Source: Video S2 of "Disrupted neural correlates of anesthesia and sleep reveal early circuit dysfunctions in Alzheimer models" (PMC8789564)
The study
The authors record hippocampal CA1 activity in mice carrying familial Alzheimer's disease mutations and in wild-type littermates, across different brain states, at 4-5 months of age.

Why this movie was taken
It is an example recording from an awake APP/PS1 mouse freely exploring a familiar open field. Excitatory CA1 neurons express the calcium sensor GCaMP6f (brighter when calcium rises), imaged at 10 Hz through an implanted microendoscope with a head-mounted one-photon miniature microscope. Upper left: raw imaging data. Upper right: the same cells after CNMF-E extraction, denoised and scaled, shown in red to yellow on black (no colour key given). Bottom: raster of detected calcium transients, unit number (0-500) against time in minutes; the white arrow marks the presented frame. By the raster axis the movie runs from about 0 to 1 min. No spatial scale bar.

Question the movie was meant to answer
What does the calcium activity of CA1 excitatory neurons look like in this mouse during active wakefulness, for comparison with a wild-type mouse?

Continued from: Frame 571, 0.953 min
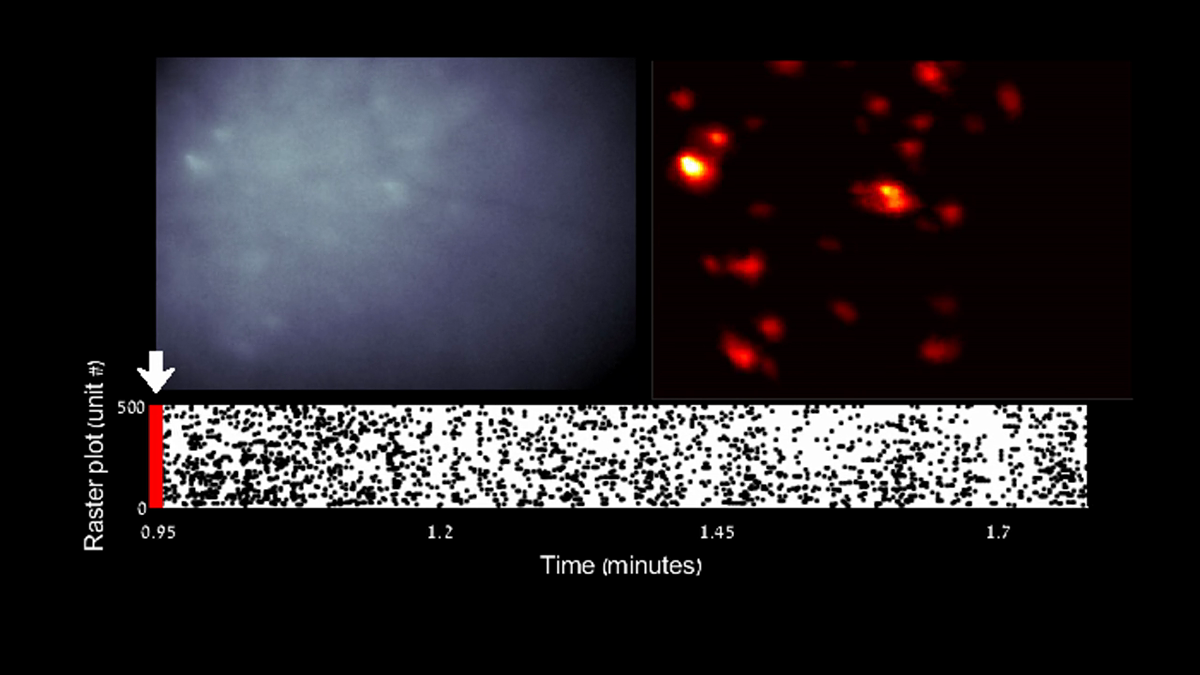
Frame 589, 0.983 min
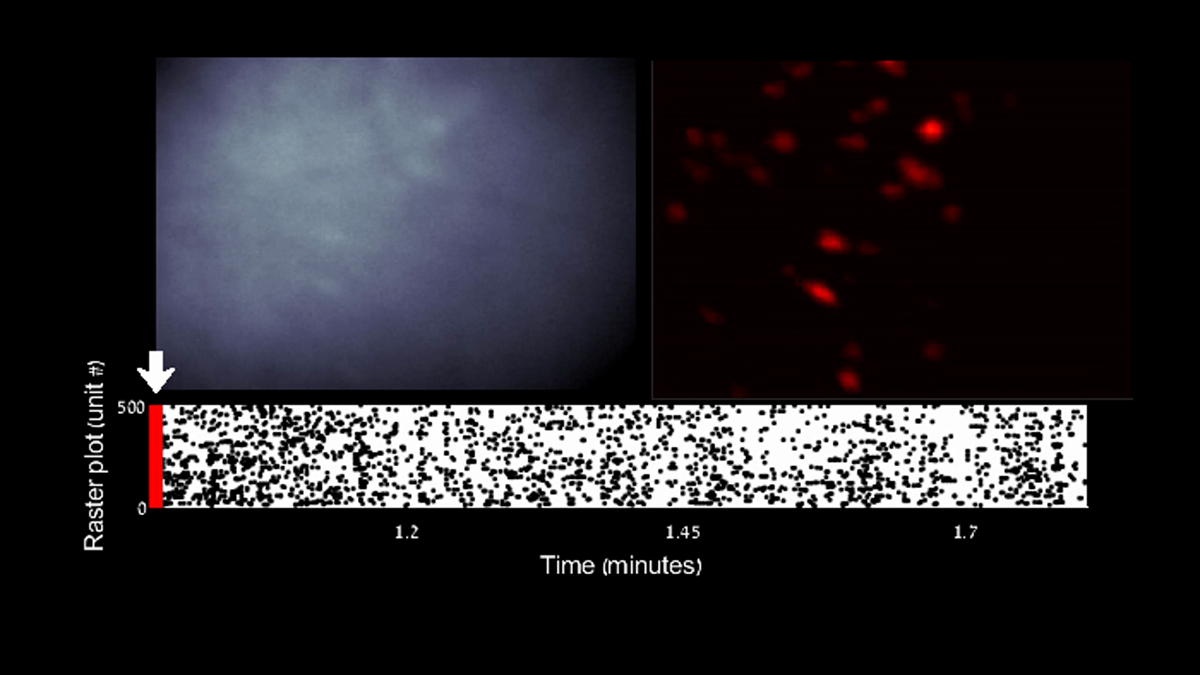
CA1 first reaches its strongest population activity so far, then loses its strong firing and settles into broad, mostly weak activity. By 0.958 min the total extracted calcium signal is at its peak: near the field's edge, an elongated signal beside the brightest neuron goes from dark to strong within 0.3 s, with a raw spot, another neighbour strengthens by 0.963 min, and several distant cells fire at the same time. The edge group then fades together within a second, suggesting that a brief shared drive ended and calcium was cleared, though imperfect unmixing may enlarge it.

The central neuron stays strong until 0.968 min. As it fades, an adjoining signal persists and then broadens, so neighbours probably fired in partly overlapping sequence. New transients arise in one neuron at 0.972 min, another by 0.978 min, both with raw spots, and an elongated central cell by 0.983 min.

About fifteen cells remain visible, all well below the earlier peaks. Participation therefore outlasts strong firing by a second or so, as expected when many cells fire few spikes or are still clearing calcium; hyperactivity cannot be judged from this stretch alone.

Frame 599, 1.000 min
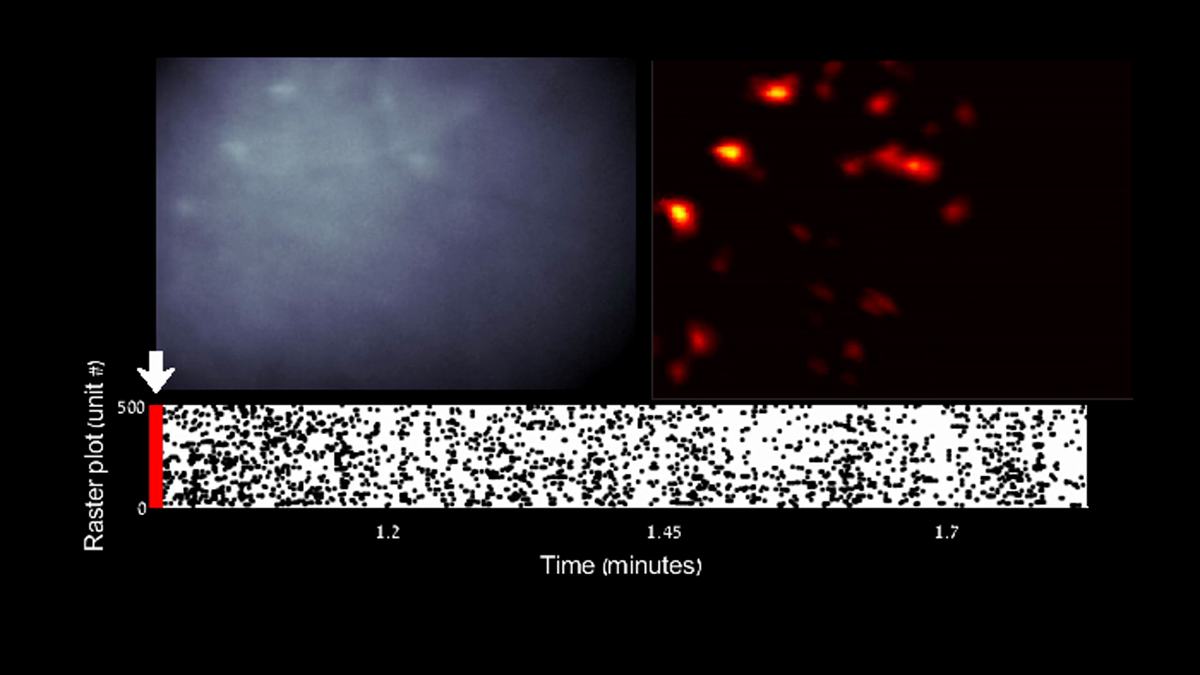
CA1 returns to strong firing within about 0.2 s, as separate groups of neurons are recruited in quick succession. A neuron at the field edge and an adjoining upper pair are brilliant by 0.987 min. A lower neuron and one above the edge cell follow by 0.990 min, and an upper neuron builds by 0.997 min to be among the strongest now. All have clear raw spots, so these are genuine calcium rises in cells spread across the field.

These neurons rise within a few tenths of a second but fade more slowly, as burst-driven calcium entry followed by clearance predicts. The pair and the lower neuron are already declining, while the edge cell stays bright, suggesting continued spiking. Shared excitation or brief disinhibition could link these closely spaced onsets.

Fifteen to twenty cells are visible, so most units remain dark. Over this minute, CA1 shows sparse, rapidly changing activity with brief joint firing; only comparison with a wild-type mouse can show whether it is excessive.

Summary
Excitatory CA1 neurons integrate CA3 and entorhinal input under local inhibition. Spikes, especially bursts, admit calcium, which GCaMP6f reports with a slower decay. In healthy explorers many of these neurons are place cells, so active membership should change as the animal moves.

Here CA1 began sparsely, with about ten or fewer visible cells at most moments until 0.2 min, broken at 0.157 min when about ten scattered sites started within one 0.1 s frame. Participation then rose to about twenty (0.237-0.274 min), with small co-active sets at 0.311, 0.378, 0.390 and 0.472 min, each fading as other cells took over. From 0.540 to 0.632 min one neuron stayed strongly active, while most others quietened after about 0.58 min. Activity was mostly sparser until 0.8 min and nearly silent at 0.775-0.790 min. A strong trio at 0.809 min preceded a busier phase lasting to 1.000 min, with a joint onset of thirteen sites at 0.935 min and peak activity near 0.958 min. Strong transients typically rose within 0.2-0.4 s and halved in about half a second. I saw no network-wide discharge.

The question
The movie answers this for one minute of one mouse, probably APP/PS1: CA1 activity is sparse, scattered and rapidly changing, with brief joint firing and alternating quieter and busier periods. The frame at 0.000 min shows the quiet state, 0.274 min wider but moderate participation, 0.472 and 0.809 min small strong groups, and 1.000 min the busy state; the rasters agree.

Measured the same way, the wild-type example looks alike. Visible cells average about 11 per frame in both; clearly bright ones 2.8 here and 2.6 in wild type; onsets are about 3.9 per active site per minute in both. Raster marks cover 31% here and 33% in wild type over the presented minute (31% and 26% over the 1.8 min shown). So this pair shows no obvious awake hyperactivity. That is not proof of none: it is one minute from one animal each, display scaling may differ between movies, behaviour is not shown, and this genotype is not fully certain. Other CA1 imaging in APP/PS1 mice found more hyperactive cells during running but fewer in quiet wakefulness (PMC9723144), so the mix of running and pausing matters.

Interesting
1. Population participation waxes and wanes over tens of seconds (denser at about 0.2-0.55 min and from 0.8 min). The wild-type raster fluctuates too, so this is probably ordinary. It could follow running, pausing or arousal, or shifting inhibition; the fluctuation is fairly certain, its cause unknown. Test with position tracking, field potentials and interneuron imaging, in both genotypes.

2. Cells sometimes start together. Scattered sites rose in one 0.1 s frame at 0.157, 0.311, 0.351 and 0.935 min, and frames with seven or more onsets are twice as common as when onset times are jittered (32 against 16). Wild type shows a smaller excess (39 against 27). Adjoining cells also co-start one and a half to three times more often than chance, but only within about one or two cell widths and similarly in wild type, so blur or imperfect unmixing may explain that part; two-photon work found no shared place fields among neighbours (PMC12933062). Shared input, disinhibition or ripples could explain the scattered events; confidence is good for 0.157 min, moderate elsewhere. Test with two-photon imaging and simultaneous field potentials.

3. One neuron stayed bright for over five seconds, then decayed at the usual rate (0.540-0.632 min). The next longest strong bout here lasted about 1.6 s, and the longest in the wild-type movie 1.2 s. This suggests sustained spiking, perhaps while the mouse lingered in its place field, or excess excitability. Prolonged activity is fairly certain, its cause is not, and one cell cannot represent a genotype. Test whether such events track position, are commoner than in wild type, or cluster near plaques.

